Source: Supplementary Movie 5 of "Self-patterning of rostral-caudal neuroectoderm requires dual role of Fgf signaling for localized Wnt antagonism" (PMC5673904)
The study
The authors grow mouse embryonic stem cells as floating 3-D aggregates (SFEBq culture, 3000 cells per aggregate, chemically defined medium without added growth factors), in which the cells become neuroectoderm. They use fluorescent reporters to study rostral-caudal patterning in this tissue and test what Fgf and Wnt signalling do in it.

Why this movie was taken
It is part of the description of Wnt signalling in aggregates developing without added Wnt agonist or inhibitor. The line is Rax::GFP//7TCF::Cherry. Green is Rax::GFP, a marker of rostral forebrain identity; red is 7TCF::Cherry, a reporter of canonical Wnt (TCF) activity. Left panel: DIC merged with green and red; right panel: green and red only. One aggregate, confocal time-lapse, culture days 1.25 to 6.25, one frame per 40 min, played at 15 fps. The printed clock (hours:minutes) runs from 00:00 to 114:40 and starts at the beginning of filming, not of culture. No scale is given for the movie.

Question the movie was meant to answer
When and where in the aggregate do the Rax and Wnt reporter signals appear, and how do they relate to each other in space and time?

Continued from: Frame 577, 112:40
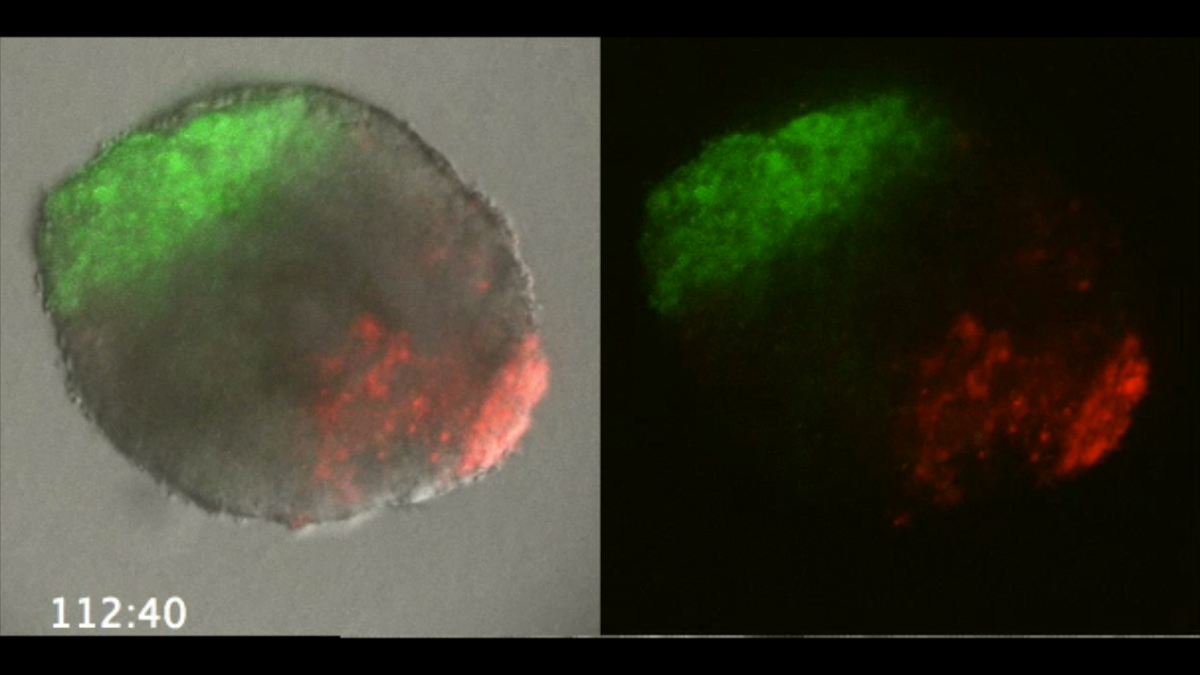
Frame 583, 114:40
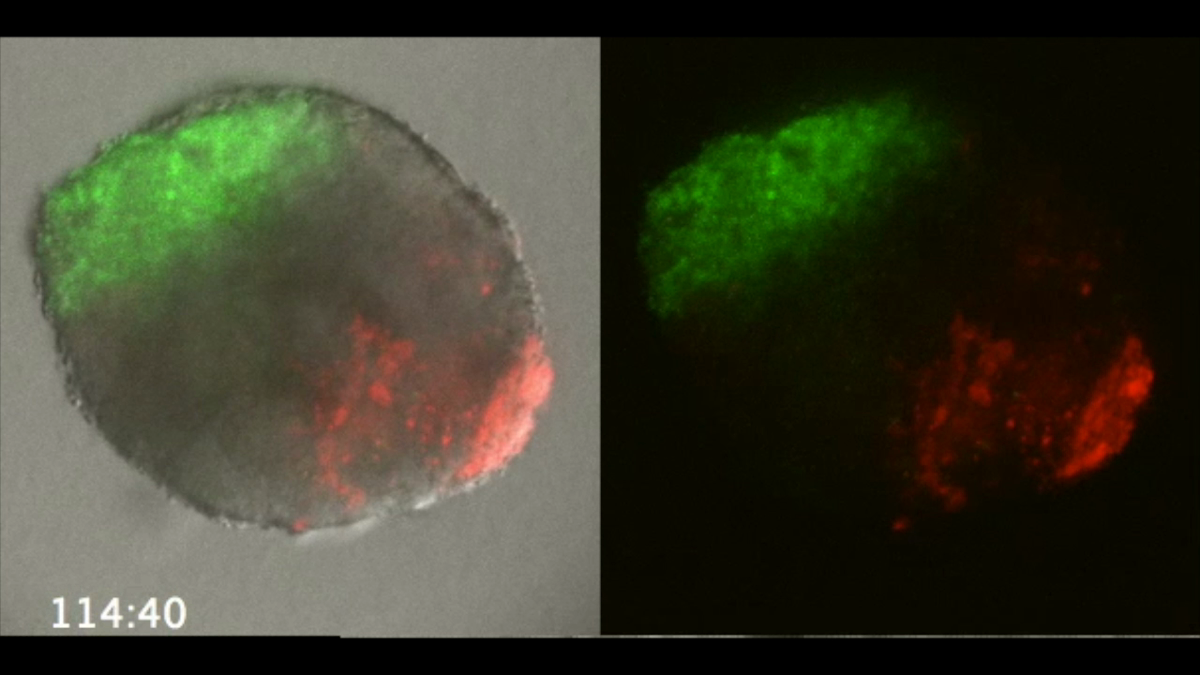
The aggregate ends filming, at about day 6, with its two-sided pattern intact, while the inner Wnt-responsive cells keep rearranging. Over two hours their 7TCF::Cherry network thins in places and its innermost part draws into a more continuous strand reaching toward the adjoining margin. Small bright spots persist between this strand and the marginal band; they could be single cells or fragments of dying ones. The band itself keeps its shape and clean inner edge, so the contrast between a cohesive marginal group and a mobile inner one holds, though small depth shifts could exaggerate it. Rax::GFP cells and overall size barely change.

Across the movie, Rax became detectable at about 64–67 h, some 5–10 h before the Wnt response, which was a barely detectable rise at about 72 h and a definite domain by 77–80 h. The two then occupied opposite sides without visible mixing. With no added Wnt agonist or inhibitor, this asymmetry probably arose from the aggregate's own signals. The spatial exclusion fits Wnt antagonising rostral identity, but one optical view of reporters cannot establish cause. Nor need every aggregate look like this: in earlier work with the same reporters, day-7 aggregates were Rax-only, mixed or Wnt-only, and smaller starting numbers shifted them toward Wnt (PMC4833820).

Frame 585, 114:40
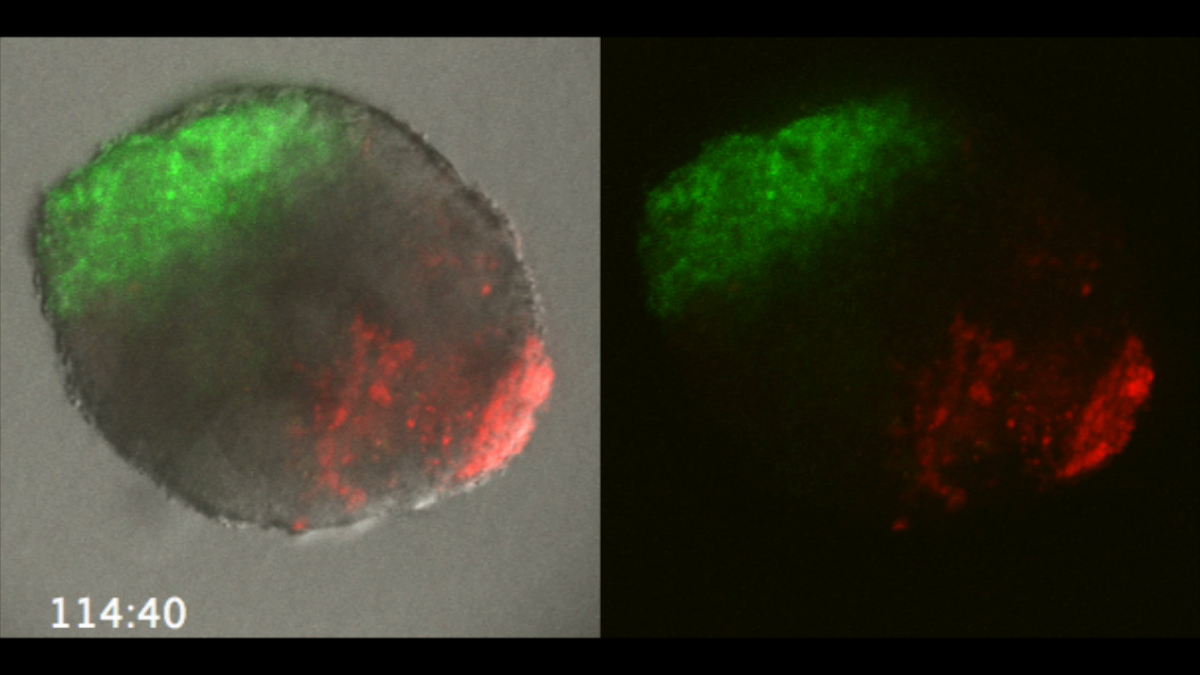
The aggregate has not changed, because the clock still reads 114:40 and this is the same final moment held on screen. Every Rax::GFP and 7TCF::Cherry cell keeps its place, and the slight fading of faint haze between the domains reflects video compression, not loss of reporter.

The end state therefore stands at about day 6: Rax-expressing cells fill one side, and Wnt-responsive cells form a cohesive marginal band and a looser inner network on the other. One caution applies to the unlabelled zone between them. It includes the dark, thick core, where scattering could hide weak reporter, so it shows that strong expression of either marker is absent there, not that those cells lack Rax or TCF activity. They may have taken other neural identities, which neither reporter would reveal.

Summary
The aggregate turns a nearly uniform mass of stem cells into tissue with two opposed identities, without added Wnt agonist or inhibitor. From 0 to 40 h (days 1.25–2.9) the cells round up and the mass enlarges, probably by division partly offset by compaction or loss, with neither reporter clearly on; this silence lasts beyond 60 h. Rax::GFP appears by about 64–67 h (day 4) as patches that brighten and merge on one side. 7TCF::Cherry rises barely detectably nearly opposite from about 72 h, forms a definite cluster by 80 h (day 4.6), then brightens and spreads inward and along the margin by 92:40. Rax then concentrates into one compact domain, while a smaller Rax patch, which had brightened until about 92 h, fades to haze by 105:20. Wnt-responsive cells separate into a cohesive band at a bulging margin and a changing inner network, probably by rearrangement. By 114:40 the aggregate is roughly 1.6 times its starting diameter. Local signals, including Wnt opposing rostral fate, probably maintain this polarity, but the movie shows only the outcome.

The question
Rax::GFP appears first, at about 64–67 h, in a domain along one margin; 7TCF::Cherry follows nearly opposite, faintly from about 72 h and definitely at 77–80 h. The frames at 92:40, 105:20 and 114:40 show both strengthening without visible mixing, separated by tissue with little of either signal; those at 00:00 and 40:00 show no domain of either. The movie answers where and when the reporters become visible clearly for this aggregate and optical view. It answers their relationship only partly. Exclusion is consistent with Wnt antagonising rostral identity, but reporter delay and different detection limits hide the true order of activation, and nothing was perturbed. Scattering could hide signal in the dark core: in the same study, an aggregate treated with a Wnt agonist lights up around its periphery while its core stays dark. Aggregates of this reporter type also vary, some being Rax-only or Wnt-only by day 7 (PMC4833820).

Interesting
1. Wnt-responsive cells form two populations: a cohesive marginal band and a looser inner network that reshapes within hours, clearly faster than the band or the Rax domain. They might differ in adhesion or fate, perhaps epithelial versus mesenchymal. I am fairly sure of the split, unsure of its cause because depth may shift. Sparse nuclear labelling with 3-D tracking, then staining for E-cadherin, N-cadherin, Brachyury and Sox10, would test it.

2. The smaller Rax patch brightens about twofold from 80 to 92 h, yet is nearly gone by 105:20 while the main domain strengthens. Domains might compete, or cells might lose Rax, die or move out of view. I am confident it fades from this view, not that Rax was shut off. Full-volume imaging with lineage labelling and a destabilised Rax reporter would distinguish these.

3. The margin bulges where Wnt response is strongest, from about 84 h. Wnt might drive local growth or elongation. The coincidence is clear, causation uncertain. EdU labelling, cell tracking and timed Wnt inhibition across many aggregates would test it.

